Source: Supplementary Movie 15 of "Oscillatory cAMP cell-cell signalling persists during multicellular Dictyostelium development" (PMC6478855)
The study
The authors express an Epac1-based cAMP FRET sensor in the social amoeba Dictyostelium discoideum and film it at different multicellular stages, in wild-type cells and in signalling mutants, to follow cAMP inside the cells.

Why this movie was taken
It tests what happens to cAMP signalling when slug tissue has been disrupted. Cells of a migrating slug were mechanically mixed into a thick cell suspension, then filmed. No mutant is named for this movie; the strain is probably wild-type Ax2. Single panel: greyscale FRET ratio image (465/525 nm emission), scale 0.5 (black) to 1.4 (white); a higher ratio (lighter) means more cAMP. Magnification 20x; no clock or scale bar in the frames. The stated interval is 30 s and the stated total 308 min, but the file has 505 frames, about half of them distinct, so the exact time per frame is unsure.

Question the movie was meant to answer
How does the cAMP signal behave in space and time after slug cells are mixed, and how does the tissue's organisation change?

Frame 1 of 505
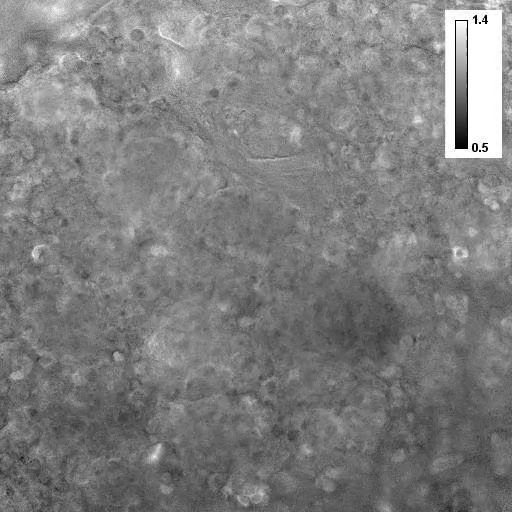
This is a slab of Dictyostelium slug tissue whose architecture has been destroyed: prestalk cells, normally gathered at the front and tip, and prespore cells behind them should now be intermingled, though the sensor does not distinguish the types. During aggregation, extracellular cAMP binds the receptor cAR1, which activates adenylyl cyclase ACA; the cell makes and secretes more cAMP, then adapts, while phosphodiesterases outside (PdsA) and inside (RegA) clear the signal. This excitable relay sends waves through the population and guides chemotaxis. Inside cells, cAMP also drives PKA and hence differentiation. The Epac1 sensor opens when it binds cytosolic cAMP, losing FRET and raising the 465/525 ratio. The experiment asks whether cells that have already reached the slug stage can relay cAMP again once mixed, and whether they rebuild an organised tissue.

At present the cells show no coordinated cAMP signal: the ratio is mid-range nearly everywhere, with no wave band or spiral. Broad, slightly lighter and darker patches probably reflect uneven thickness and focus as much as cAMP. A few scattered, rounded cells and small clusters read higher; they may hold more cAMP, or be damaged by mixing. The cells form a continuous, disordered layer without a tip or mound. A single frame cannot exclude asynchronous pulsing.

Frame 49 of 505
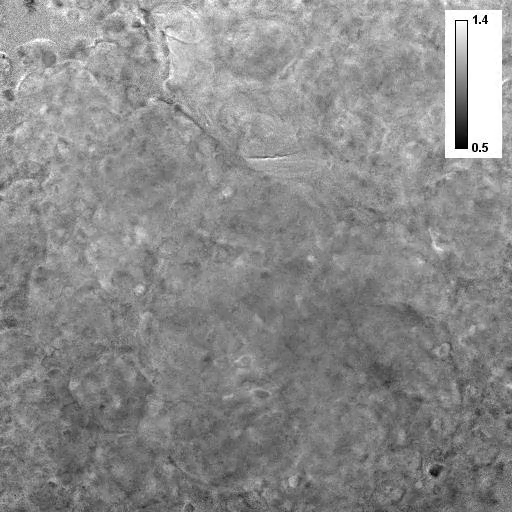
The mixed cells are re-adhering into a cohesive tissue, but they show no relayed cAMP wave yet. Early in this interval, rounded clumps with clear outlines sit side by side; these outlines then fade as neighbouring clumps merge into a smoother, more even layer. Cell-cell adhesion probably drives this: slug-stage Dictyostelium cells carry adhesion proteins such as TgrB1/TgrC1, and rounded clumps that fuse when they touch behave like cohesive aggregates. At one margin the tissue now ends in rounded lobes against a noisy, apparently cell-poor area, which fits cohesive cells pulling inward. A static crease nearby may be a sheath remnant or substrate feature.

The ratio stays mid-range, without a travelling band or spiral, though brief pulses could be missed. The broad low-ratio patch breaks into dark seams that narrow and fade, more like clefts closing between clumps than cAMP falling, which supports the earlier thickness-or-focus reading. Most isolated high-ratio cells also disappear, perhaps incorporated or moved out of focus.

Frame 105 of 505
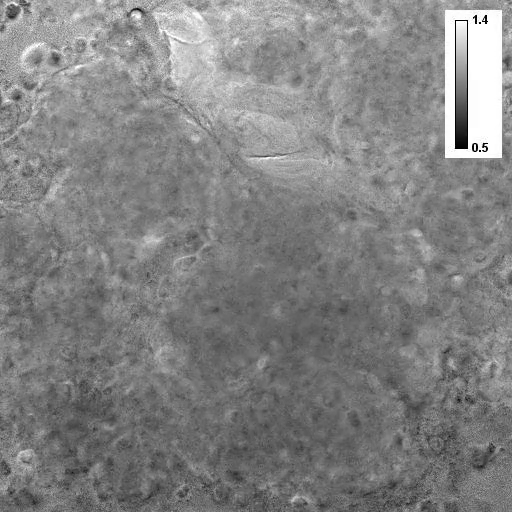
The mixed cells continue to compact into larger cohesive masses, and beyond the crease small groups of cells already seem to fire cAMP locally. The outermost mass there rises to a peak near frame 64 and fades by about 74. The small rounded patch against the crease then brightens, peaks near 78 and switches off within about eight frames. Both keep their outlines while the ratio rises and falls, so brief ACA-driven pulses ended by adaptation and RegA breakdown fit better than a change in thickness. Their order could mean relay or two independent sources; no front enters the central tissue.

Meanwhile the central tissue becomes smoother, and a broad rounded mass stands out from coarser surroundings. At two opposite margins the tissue draws back, exposing apparently cell-poor substrate and leaving rounded cells behind. Adhesion with actomyosin contractility probably drives this, though cells crawling inward would look similar. One dark cleft narrows and shifts toward the retreating margin, as a gap between clumps would.

The central mass reads slightly lower than before. This slow drift has no front, so it could mean a modest fall in cytosolic cAMP or simply thicker tissue. No tip has formed.

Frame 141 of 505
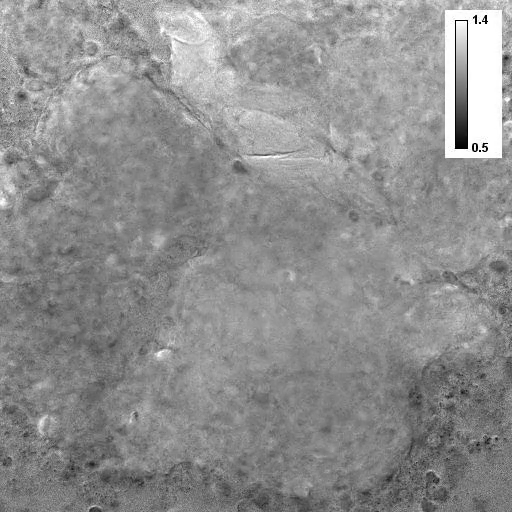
The mixed slug cells have resumed relaying cAMP across a whole mass: this is the first wave seen to travel through the tissue, after only small local pulses. Through frame 123 the central mass stays uniformly low. From about frames 125-127 the ratio rises in a small patch at one outer edge. The raised zone then spreads inward behind a diffuse front, and by now it fills most of the mass. A front crossing tissue whose outline barely moves is hard to explain by thickness or focus, and probably too fast for cell migration. It fits excitable relay, with cAMP released by active cells triggering ACA through cAMP receptors in their neighbours.

The adjoining mass stays low, so the front has either not reached it or does not cross their boundary. A small separate lobe and tissue beyond the crease also brighten, by relay or independent firing.

The masses are now rounder and more sharply bounded, but much of that change appears in one step between frames 121 and 122, where the recording jumps. Unseen time, refocusing or both lie there, so the wave's delay after mixing is longer than the frames alone suggest, and a disturbance at the break could have helped trigger it. A full fall in the ratio, as adaptation predicts, is not yet visible.

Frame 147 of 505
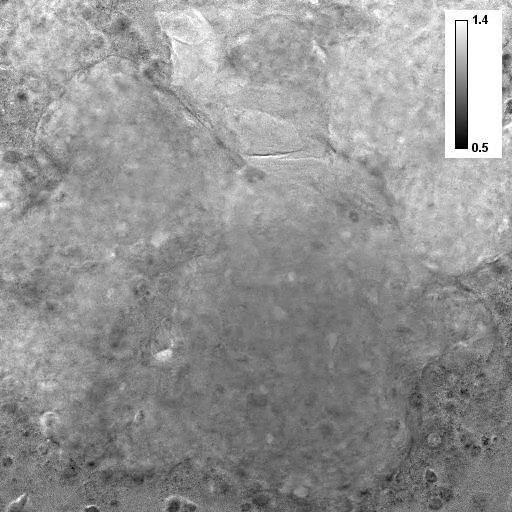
The mixed tissue completes its first visible relay pulse: cells in the central mass switch their cAMP signal off as neighbouring masses switch theirs on. The ratio falls first in the outer part of the central mass, where tissue away from the fading zone is still raised. The low region then spreads, while the raised zone shifts toward the crease, where cells that were low before now brighten. A fall trailing a moving front fits a travelling pulse, supplying the decline missing earlier. Receptor-linked adaptation of ACA, secretion and breakdown by RegA probably cause it, leaving cells briefly refractory.

The tissue beyond the crease brightens most strongly, almost as a block. The adjoining low mass now fires too, so it is excitable. Its rise is clearest near its outer margin while the seam facing the central mass stays low until late, suggesting a separate pacemaker or a wave entering from outside the field rather than simple crossing. Mass outlines hardly change, so this is signalling rather than rearrangement.

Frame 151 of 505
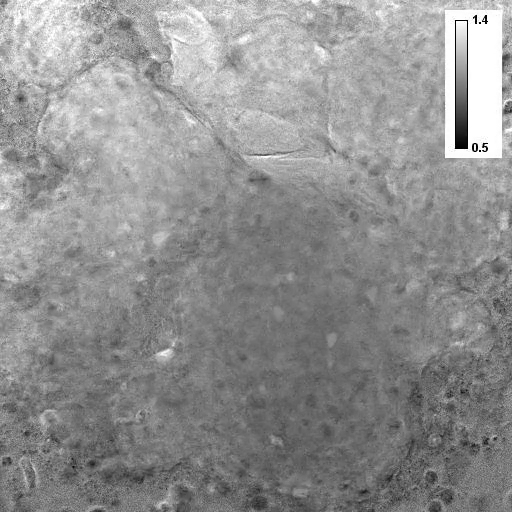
The relay pulse is now passing through the adjoining mass, while cells behind it shut down. There the high-cAMP zone shifts from near the outer margin toward the rounded far lobe, which brightens sharply by frame 150, as the cells that fired first fall back. This moving rise and fall strengthens the case for a travelling wave within this mass, fed from its outer side, rather than one block firing together. A separate mass across the dark cleft also brightens at about this time, perhaps because secreted cAMP diffuses across the gap, though it may share a distant source.

The central mass loses its last raised zone beside the crease and stays low despite active neighbours, so its cells are probably refractory, or the seam limits cAMP transfer. Beyond the crease, the strongly activated tissue dims gradually over most of its area, while a rounded patch beside it that was low now rises, showing that firing order varies locally. Mass outlines barely move.

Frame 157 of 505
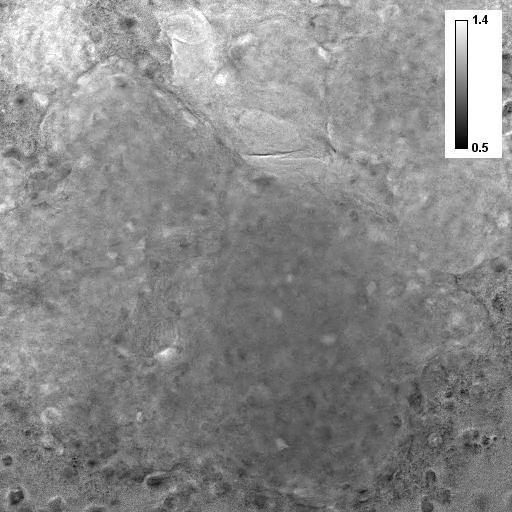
The adjoining mass is now ending its pulse: the cAMP rise has run out of tissue at the far lobe, and the cells there are switching off. The decline comes from the side facing the central mass and sweeps outward. The lobe's inner part falls first, by frame 155 the raised ratio is largely confined to its outer part, and by 157 only the margin and scattered cells stay high. This directional fall supports the travelling wave inferred earlier, with ACA adaptation and RegA breakdown probably clearing cytosolic cAMP behind it.

The mass across the cleft remains high while the lobe dims, so its cells are out of phase, probably having fired later or for longer. Beyond the crease, the tissue keeps dimming gradually. The central mass stays low with no second wave, which fits recovery from its earlier pulse, or simply no new trigger. Mass outlines hold, while the gap beside the lobe remains open, so these masses are still separate and no tip has formed.

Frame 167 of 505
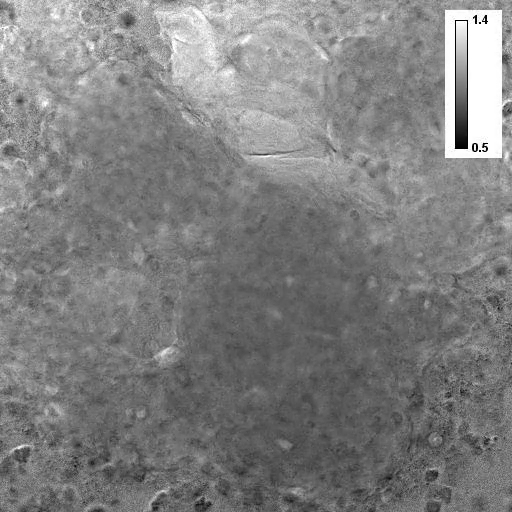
The tissue is returning to low cAMP after its first relay pulse, and no second wave has started. In the adjoining mass, the last raised cells along the far lobe's margin switch off gradually, leaving the lobe nearly uniform. The mass across the cleft, still high at frame 157, now falls too. Its later decline supports the idea that it fired out of phase, rather than holding cAMP permanently high. Breakdown by RegA, with ACA adapted or no longer stimulated, probably explains this slow clearance.

The central mass stays low, well after its own pulse. Refractoriness may have ended by now, so its silence could equally mean that no pacemaker is triggering it. Beyond the crease, the broad tissue dims further, but a small lobe and the patches against the crease remain high. With their fixed outlines, these may hold more cAMP or simply be thinner tissue. The masses keep their general arrangement, although the lobe's edge facing the cleft becomes less distinct, perhaps as cells begin to bridge it.

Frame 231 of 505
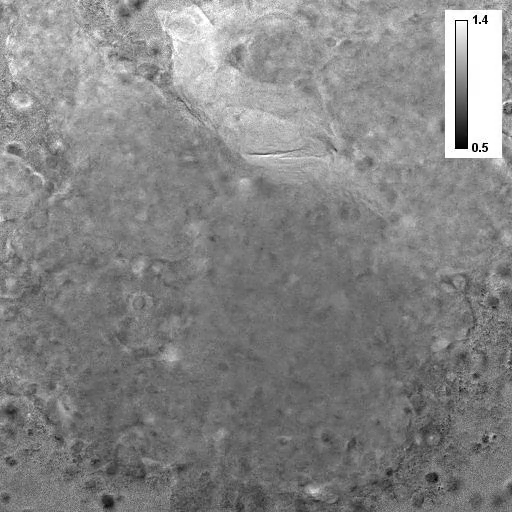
Most of the tissue rests between relay pulses, but cells near the cleft fire again locally. The mass across the cleft reaches its lowest ratio around frame 185, recovers, and stays clearly high from about 205 to 221. The rounded end facing it then rises, peaks near 227 and starts to dim as the mass across the cleft also falls. This rise and fall fits a small pulse passed to the rounded end, though shared triggering is possible; it does not spread into the central mass. The two masses have meanwhile come into contact along part of the cleft, which could let secreted cAMP pass.

The rounded patch beyond the crease, still raised at frame 167, is low by about 178, so it was the last of the first pulse to clear. The tissue against the crease remains high throughout, which favours thin tissue or an optical effect there.

The largest mass drifts slowly upward from its post-pulse minimum, without a front. This could be basal cAMP recovering after the pulse or a change in thickness. Its side seam fades and cells leave more bare substrate at the lower outer margins, so merging and compaction continue. No tip has formed.

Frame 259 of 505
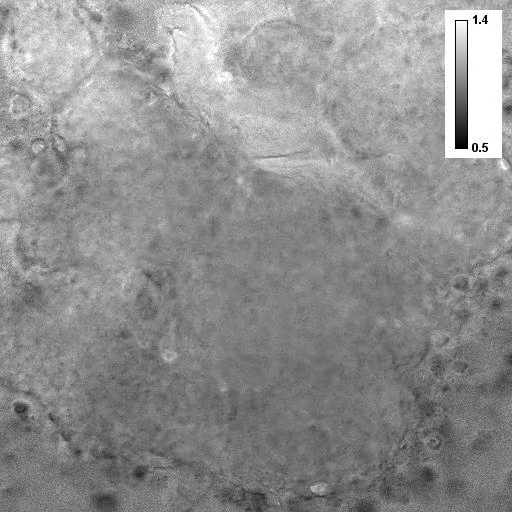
A new cAMP rise is probably beginning in the mixed tissue, from its edges, and this time in several masses at once. The rounded end, still raised at frame 231, falls back to a low ratio by about 240. By frame 254 its cells read higher again, and by 259 this zone is broader and brighter, grading into a still-low centre. The small mass across the cleft, the outer side of the merged tissue and the tissue beyond the crease also rise late. The cell-poor substrate does not brighten with them, which argues against a uniform shift in the ratio. Cells that have recovered excitability may be responding to renewed ACA-driven cAMP release, but without a clear travelling front, independent firing or slow basal drift remains possible.

Meanwhile, the masses behave increasingly as one body: internal seams stay faint and a continuous rounded rim bounds the outer side. Adhesion and contraction would produce this, but the rim sharpens in a single step between frames 234 and 235, where the recording jumps. The gap hides an unknown time, so remodelling or refocusing could account for it, and pulses may have passed unseen. No tip has formed.

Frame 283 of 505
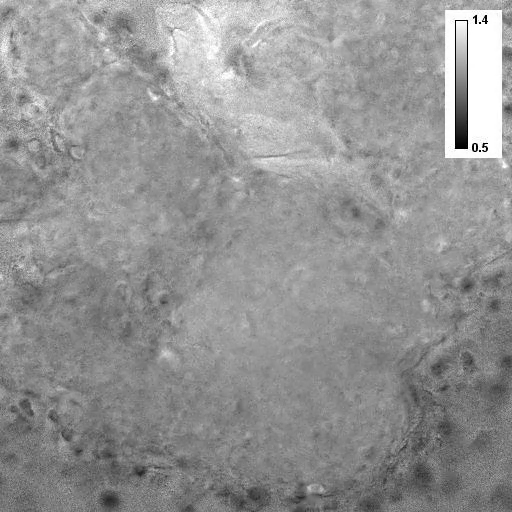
The mixed tissue now relays the rise that was only probable at frame 259, and some masses fire twice. In the adjoining mass, the raised zone enters from the rounded end and peaks near frame 264, the ratio falls partway by 270, and a second front from the same side peaks near 274 before the mass dims. The tissue beyond the crease also peaks twice, near 260 and 271. These pairs are about ten frames apart, or 5 min at 30 s per frame, close to the cAMP rhythm of aggregating cells and tight mounds (PMC6345914). ACA-driven relay, adaptation, RegA breakdown and quick recovery could produce them.

The central mass gives only a weak, incomplete rise near frame 262. Its full pulse starts later, along the outer margin away from the rounded end, and spreads toward the crease and seam, so it is broadly high by 283 while the rounded end has fallen. The wave therefore need not have crossed the faded seam; a separate source or an entry around the outer side is more likely, and the masses need not be coupled.

Beyond the crease, much of the tissue falls while the rounded patch peaks slightly later, as in the first pulse, suggesting a repeatable local firing order. No tip has formed.

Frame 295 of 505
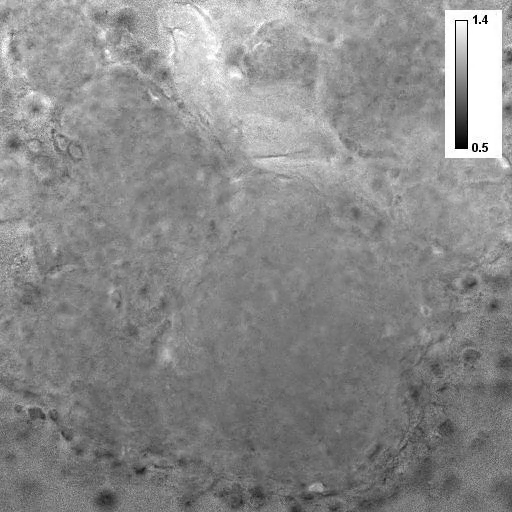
The second relay pulse is ending in the central mass, where the cells switch cAMP off broadly in the order the wave reached them. The ratio falls first along the outer margin, away from the rounded end, and the low zone then spreads toward the crease and seam. At frame 287 the crease side is still raised, but by 291 most of the mass is low. This order supports entry from the outer margin rather than from the neighbour across the seam. ACA adaptation and RegA breakdown probably clear the cAMP, as after the first pulse; the fall is quicker than the spread of the rise, so cells in different places are losing cAMP almost together.

Neighbouring cells are out of phase. Tissue along the outer side near the crease rises around frames 291-293, and the mass beside the faded seam brightens slightly as the centre falls, perhaps through onward relay. The low centre is now rounded against these higher neighbours, so coupling across the seam may be incomplete. Beyond the crease, the rounded patch falls, and the broad tissue beside it stays low. No tip has formed.

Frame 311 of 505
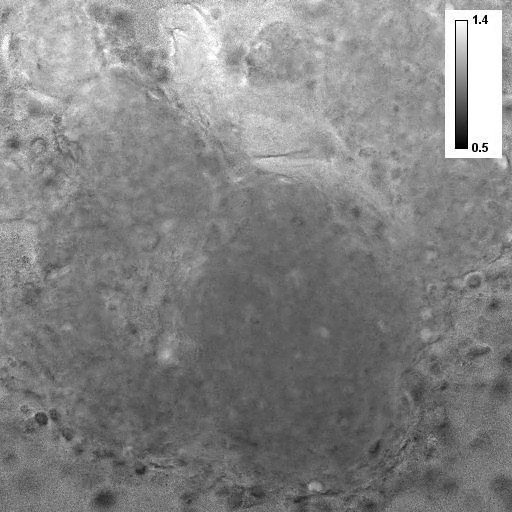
The central mass completes its second pulse while a third cAMP rise is probably starting elsewhere. The fall in ratio continues from the outer margin toward the crease and seam, leaving the mass almost uniformly low by about frame 306, probably through ACA adaptation and RegA breakdown. Tissue on the outer side near the crease, which rose around frames 291–293, also falls back later, so it probably fired out of phase.

From about frame 306, cells in the mass across the cleft and in the broad tissue beyond the crease read higher, followed by those in the rounded end beside the cleft. These sites also rose early in the second pulse, which fits a recurring pacemaker or entry route there. The new rise comes about 55 frames after the last one began at the rounded end. It cannot be compared with the gap before, which contains a break in the recording and a small local pulse, so any change in rhythm is still open. No clear new front is visible yet.

The low central mass is again distinct from the higher, mottled seam, so fusion has not made the tissue signal uniformly. No tip has formed.

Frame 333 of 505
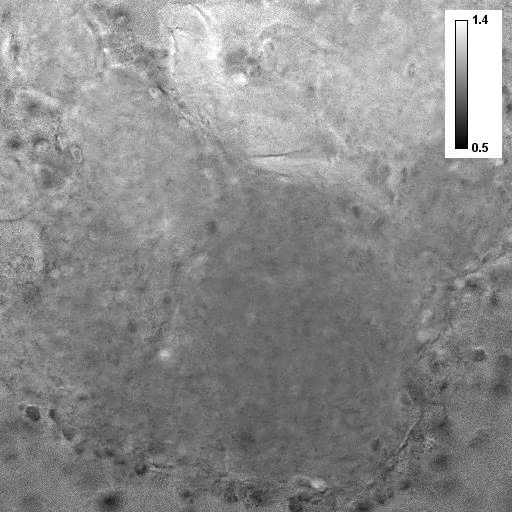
The mixed tissue is now relaying a third cAMP wave, confirming the rise that was only probable at frame 311. Cells at the rounded end beside the cleft brighten most clearly by frame 322. The raised zone then spreads inward along the tissue flanking the seam, becoming broader and fainter by 329–333 as the rounded end begins to dim. This repeats the second pulse's route, supporting a recurring pacemaker or entry point there; ACA-driven relay with adaptation behind the front probably explains the advance and fading.

Beyond the crease, the broad tissue keeps rising and is strongly raised by 333, while the rounded patch within it again rises later. Adjacent tissue on the far side of the crease stays low, leaving a fairly sharp signalling boundary.

The central mass rises only slightly and evenly, with no front. It may be recovering basal cAMP or responding weakly, or its thickness may be changing. Its edge against the seam softens, but no tip has formed.

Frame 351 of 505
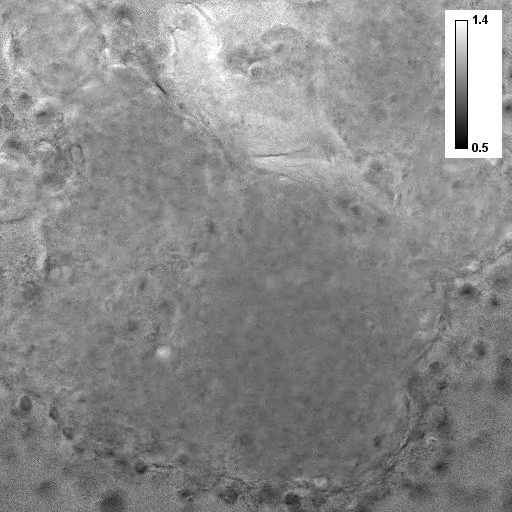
The third cAMP pulse ends in the cells that fired first, and is passed on only weakly. Beyond the crease, the broad tissue that was strongly raised at frame 333 begins to fall within a frame or two, pauses near 339, and is low over much of its area by 351. Its neighbour on the outer side rises meanwhile, but slowly and by much less, so their boundary fades as the two levels cross. The boundary stayed in place while the broad tissue was fully active, so it probably marks where two masses meet and where relay is delayed or weakened, rather than a moving front. Some secreted cAMP may still have reached the neighbour, while adaptation and RegA cleared the signal behind.

In the tissue flanking the seam, the low zone spreads inward from the rounded end, leaving only a weak rise farther along, so this wave fades as it travels.

The central mass gains a little more signal, evenly and without a front, which looks like continued recovery after its last pulse; slow optical drift is also possible. It has not taken part in this wave. Tissue against the crease stays high, as before, which again suggests an optical effect. No tip has formed.

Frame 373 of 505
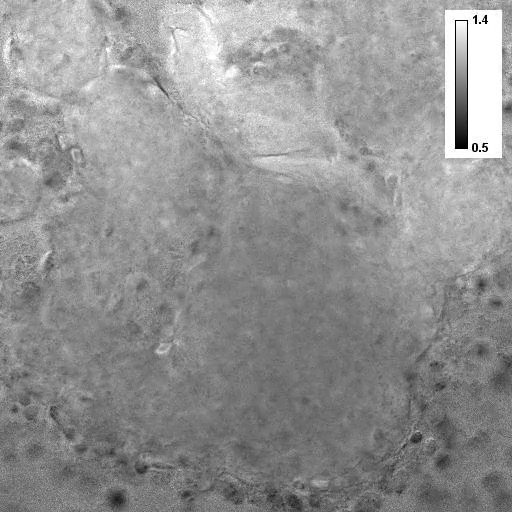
The mixed tissue is starting a fourth cAMP wave from the same rounded end beside the cleft. Cells there stay low until about frame 358, brighten from 362, and the raised zone then broadens inward along the crease. By 373 it grades into still-low tissue near the seam, while the mass across the cleft also rises. Recovered cells are probably relaying through ACA again, and a third use of this route strengthens the case for a recurring pacemaker or entry point.

The rise begins a little over 50 frames after the third one, close to the gap before it, so the main rhythm here looks steady, at about 26–28 min if frames are 30 s apart.

On the outer side near the crease, cells brighten strongly from about 362. They also fired late in the second pulse, so this could be delayed relay of the third pulse or a separate source. The adjoining edge of the central mass becomes slightly higher, but its core stays low without a clear front. No tip has formed.

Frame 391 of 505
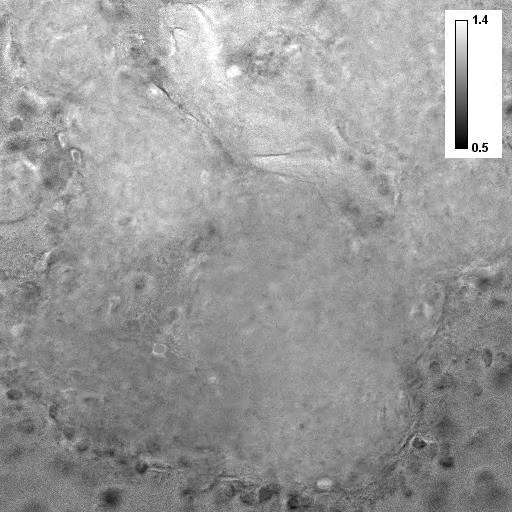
The mixed tissue relays its fourth cAMP wave inward and is already starting a fifth. The raised zone leaves the rounded end and moves along the tissue flanking the seam: by frame 382 cells at the end have dimmed while those farther along are raised, and by 388–391 the far flank is low. ACA adaptation and RegA breakdown probably clear the signal behind it. The mass beside the rounded end brightens again from about 385 and is near a new peak by 390, only about 14 frames after its last. This looks like a second close pair of pulses, as near frames 264 and 274, rather than proof that the whole rhythm is quickening.

The central mass, which took no full part in the third wave, now fires. Low until about 379, it rises first at its outer margin, clearly by 388, and broadly by 391, as the outer-side tissue near the crease dims. This directional rise indicates relay from the outer margin, not from the rounded end across the seam, and is too large for the slow recovery seen before. Low tissue beyond the crease also rises.

The rounded end's outline facing the cleft fades, so cells are probably bridging the gap, although focus may contribute. No tip has formed.

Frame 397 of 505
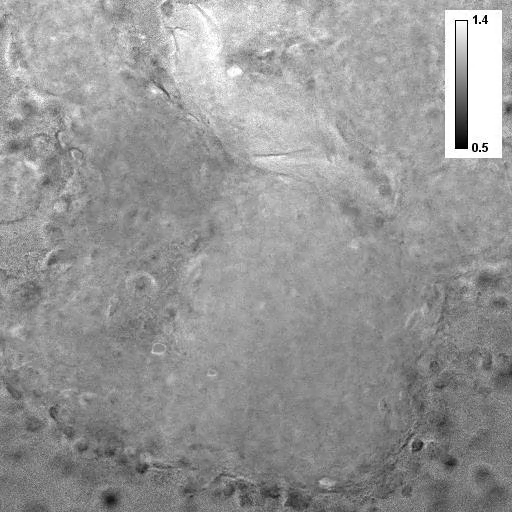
The mixed tissue fires on both sides of the seam at almost the same time, from opposite ends. In the mass against the crease, the fifth wave from the rounded end reaches the seam by about frames 392–393. Its cells then switch off, first toward the rounded end and crease and last beside the seam, so by 397 this mass is clearly low. The short interval therefore produced a real travelling wave.

In the large central mass, the raised zone that began at the outer margin crosses toward the seam. Cells in the middle peak near 394–395; by 397 the outer margin is dimming, while the seam side stays high and the outer flank below the seam rises. This is the third full pulse seen in this mass, although its neighbour has fired more often. A longer refractory period, or a source that seldom fires, could explain the slower rhythm; weak coupling across the seam would preserve it.

When the central wave reaches the seam, the cells beyond it have just fired and are probably adapted, so they would not relay it even if cAMP crosses. The sharp contrast at 397 thus reflects timing as well as any barrier. No tip has formed.

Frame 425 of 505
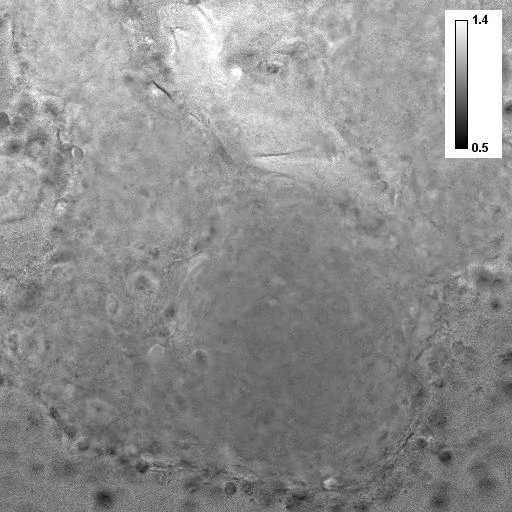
The mixed tissue again relays cAMP out of phase on the two sides of the seam. Cells in the mass that was low at frame 397, against the crease, recover and fire again, peaking near 415, about 25 frames after their last pulse. The ratio rises first toward the cleft and outer side, leaves a small low patch beside the crease and seam at frame 411, and fills this patch over the next several frames. Recovery from refractoriness and entry from the rounded end, as before, fit this order. The mass dips only slightly before it begins to rise once more by 425.

Across the seam, the wave in the large rounded mass runs out in the flank below the seam, which peaks near 399. The mass then switches off slowly. Its signal stays partly raised until about 410, then its core drops lowest at 420–425, while the strip beside the seam remains higher. Adaptation of ACA and RegA breakdown probably explain this decline. Because the outline barely moves, thickening is a weaker explanation.

The seam persists as a curved, streaked boundary, perhaps cells aligned along the interface, so fusion remains incomplete. No tip has formed.

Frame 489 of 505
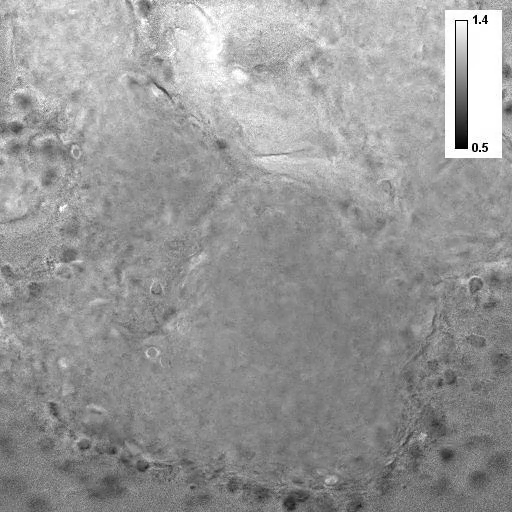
The two sides of the seam keep different rhythms: the mass against the crease relays two more waves while the large rounded mass stays off and only then begins to fire. In the mass against the crease, a weak wave from the rounded end peaks near frame 430 and reaches the seam side by about 434; a stronger one follows the same route, peaking near 460 and then 464. The cells fall between and after them, probably through adaptation and RegA breakdown. The gaps since frame 390 have been uneven, about 25, 15 and 30 frames, so the pulses are not steadily quickening.

The core of the large mass reaches its lowest ratio around 433–441, and the flank below the seam is lowest near 445. Both recover slowly without a front, the flank clearly by 468. A steeper rise then starts in the flank from about 485, and by 489 it has entered the near side of the core while the far side is still low. This order suggests relay entering from the flank, with ACA reactivated in cells past refractoriness.

Beyond the crease, the broad tissue dips around 436–446 and peaks near 484, while its static bright strip hardly changes. The streaked upper seam persists, so the neighbours' waves do not visibly cross it. No tip has formed.

